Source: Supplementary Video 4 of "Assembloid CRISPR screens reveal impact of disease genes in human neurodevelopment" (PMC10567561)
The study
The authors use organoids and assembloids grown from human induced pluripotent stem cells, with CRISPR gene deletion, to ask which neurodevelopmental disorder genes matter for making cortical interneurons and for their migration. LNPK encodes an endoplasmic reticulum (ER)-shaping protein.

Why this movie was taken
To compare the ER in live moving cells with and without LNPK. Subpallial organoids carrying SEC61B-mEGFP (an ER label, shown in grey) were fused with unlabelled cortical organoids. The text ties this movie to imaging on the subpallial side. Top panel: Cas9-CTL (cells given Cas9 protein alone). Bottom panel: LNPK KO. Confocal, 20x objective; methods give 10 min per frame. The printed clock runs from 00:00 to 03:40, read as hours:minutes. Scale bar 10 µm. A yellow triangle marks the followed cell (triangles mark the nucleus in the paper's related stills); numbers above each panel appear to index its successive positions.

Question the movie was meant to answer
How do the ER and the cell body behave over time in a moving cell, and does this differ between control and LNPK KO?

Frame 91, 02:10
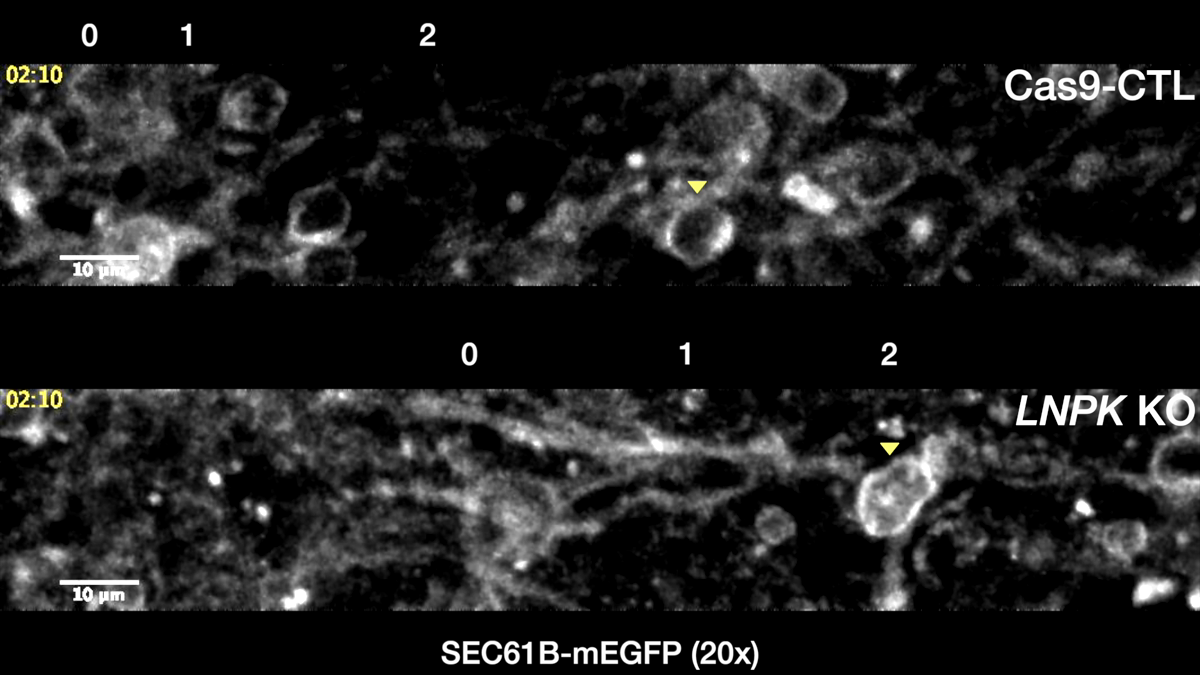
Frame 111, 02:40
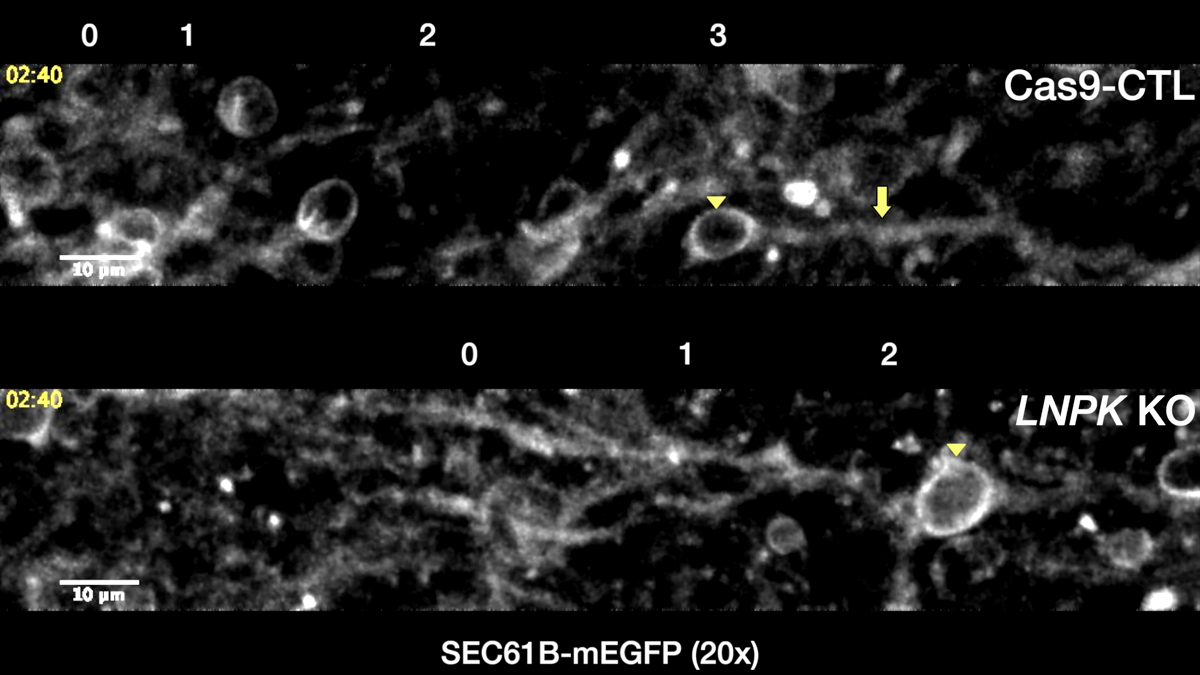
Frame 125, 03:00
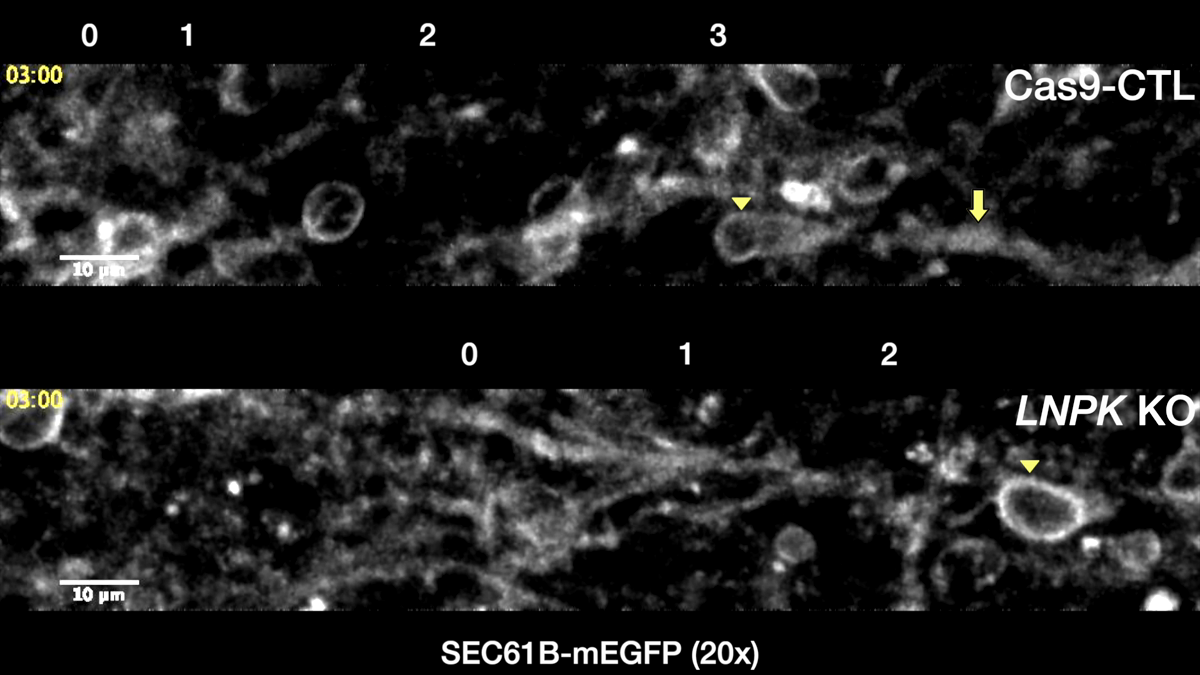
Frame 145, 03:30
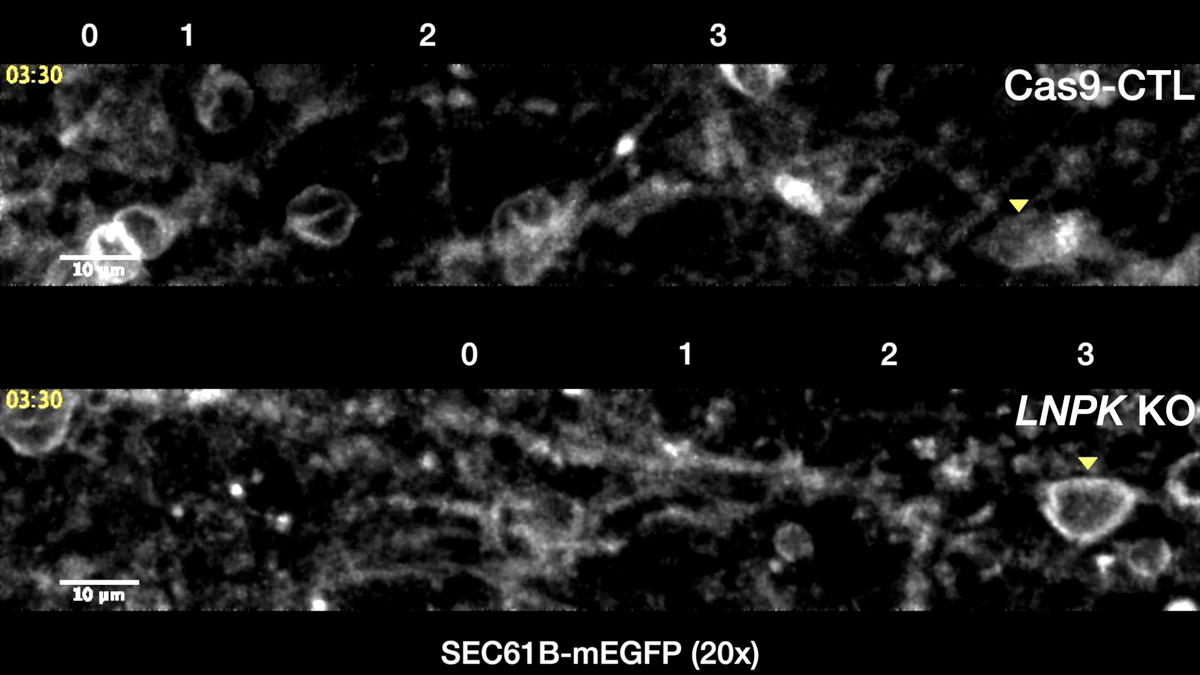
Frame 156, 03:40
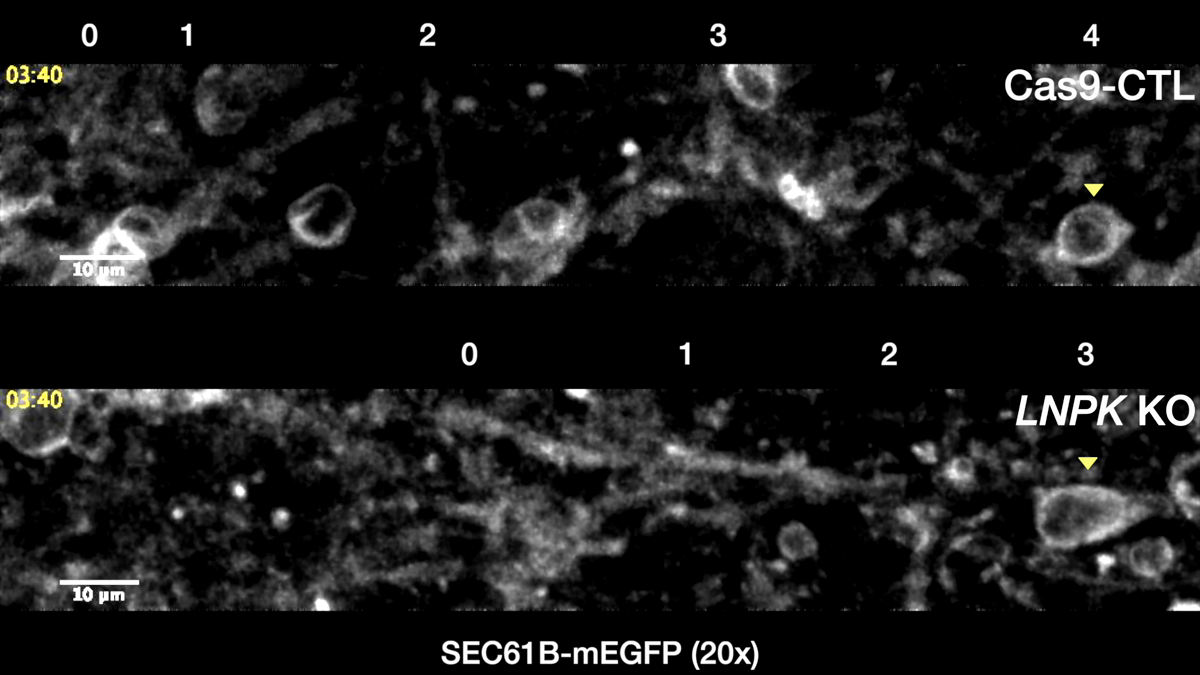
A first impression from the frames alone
Forward ER splits into a cone at the nucleus and a remote swelling, and the nucleus takes two hops to cover them. Seen: from 02:20 to 03:00 ER runs ahead as a strand. It then resolves into a nucleus-sized ER cone against the nucleus and a separate swelling about 30 µm ahead, joined by a thin, almost broken link. At 03:10 the nucleus moves through the near cone but stops short of the swelling. At 03:20 the link is reduced to a stub while the swelling thickens. At 03:30–03:40 the nucleus reaches the swelling. Known: migrating interneurons usually form one swelling ahead of the nucleus that holds centrosome and Golgi. Inference: there may be two ER pools in series, one serving the next short hop and one marking a later destination. If the ER between them really thins to a gap, the distal pool may be anchored or supplied separately.

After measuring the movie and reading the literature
Nucleus stops halfway while chasing its ER swelling
In one step of one migrating human neuron, the endoplasmic reticulum (ER) that had run ahead looked split into a near and a far part and the nucleus caught up with one stop on the way, but the parts were joined again at the next image, and a weak ER link before the nucleus jumps is already drawn in the source paper.

Migrating interneurons move in jumps: organelles push into the leading process, then the nucleus follows. The source paper adds the ER: first a strand, then a compact mass ahead of the nucleus. The first reader saw, in the control cell's last step, forward ER split into a near cone and a far swelling, and proposed two pools in series.

What cannot be tested comes first. There is no z-stack, membrane or centrosome label, or photobleaching, so a true break, anchoring and separate supply are all untested.

What is seen: in 1 of 4 steps of this one cell, the nucleus moves 15 µm, stays still for one interval, then moves 20 and 10 µm. The weakest point on the route to the swelling falls from 57 to 29 and 19, rises to 101 at 03:10 and falls to 9 at 03:20. The movie has 23 distinct images, so the split rests on two.

Is the weak link unusual? No. In the previous step of the same cell it falls from 52 to 17 and 19, and in Video 3 it is 17–39 before one of two jumps. Before the other Video 3 jump it stays at 65. Fig. 4c already draws the link without ER before the nucleus moves. Random feature pairs are often as weakly linked (median 42), so each gap alone is modest evidence. Focus contributes at 03:00 and 03:30, where rim contrast drops, but not plainly at 03:20.

Does the two-pool model gain? One fact favours it: both late steps of this cell pair a weak link with a two-move approach. Four speak against it. The parts are joined at 03:10. The nucleus lands at the 03:00 dip (x 860 versus 865), not at the cone. The far swelling keeps moving. Video 3 has a weak link but covers the distance in one interval, and neither of its jumps has a second move. Two-interval catch-ups are plotted for other cells in Extended Data Fig. 7.

The nearest opened work is the source paper itself; mouse cells with a constricted region behind the swelling come next (PMC4522564). What is left as new is small: one step in which a cone of ER remained at the nucleus, the link refilled, and the nucleus stopped halfway. The movie numbering and Extended Data Fig. 10d count this as one step.

Verdict: hop, pause and weak link are seen; the weak link is expected from the paper; serial pools are unsupported.

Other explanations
A. Focus or tilt makes the gap (about 20% as the main cause). For: rim contrast falls at 03:00 and nearly vanishes at 03:30. Against: sharp nucleus and bright swelling at 03:20; weak links recur in an earlier step and in Video 3, where focus was not measured.
B. Parts of the cone, strand or swelling belong to other cells (about 10% as the main cause). For: a ringed neighbour and debris just above the cone, a fibre at the right that predates the swelling, a crossing fibre at 01:50; random pairs are often as weakly linked. Against: the swelling moves steadily and the nucleus replaces it at 03:40.
C. Two ER pools in series, one per hop (about 5%). For: two peaks at 03:00 (about 140 and 135); a weak link accompanies a two-move approach in both late steps of this cell (2 of 2). Against: Video 3 has a weak link but a one-interval jump; joined at 03:10; the landing is at the dip, not the cone; the far mass is not fixed.
D. Splicing or tracking error (under 5%): images change at regular steps and the old nuclear position is empty after each hop.
These are rough judgements from 2 cells; A, B and the best explanation may act together.

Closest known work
Nearest opened: PMC10567561 (source; passages, figures). Same: ER goes ahead, compacts, link empties, nucleus follows, sometimes over two intervals. Left as new: only that in one step ER also stood as a cone at the nucleus and the nucleus stopped once on the way.
PMC4522564 (opened, passages): mouse MGE interneurons; centrosome moves far from the nucleus with ER and Golgi during nuclear rest, and constricted regions can set off the rostral swelling; not live ER, not two pools.
PMC7642122 (opened, passages): mouse swelling-then-translocation cycles, mean translocation 14.9 µm, soma-to-swelling 13.1 µm; no ER label.
PMC5532600 (opened, passages): review of dilation and swelling.
PMC2668765 (abstract opening only): reversible ER fission in hippocampal neurons after glutamate receptor stimulation; another context.
PMC5021524 (abstract opening only): atlastin, lunapark and reticulons in ER networks.

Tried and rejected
Splicing or repeated frames as a cause: each image is held about 7 file frames and changes regularly. Saturation: under 0.5% of pixels. Drift: about 1–2 µm over the window, too small for the hops. Static bright cluster as a focus reference: no clear trend and printed marks overlap it, not used. First link value of 0 at 02:50 probably came from an arrow masking the endpoint; redone with other endpoints. First scale-bar search was wrong; corrected. Positive control of the link measure: it finds joined cases (Video 3 frame 37, 158; 03:10 here, 101) as well as gaps. My first draft treated the weak link as special to this step and leaned on focus; the previous steps and Fig. 4c spoke against that, so focus was lowered. The 00:40–01:00 link values cross neighbouring cells and carry little weight.

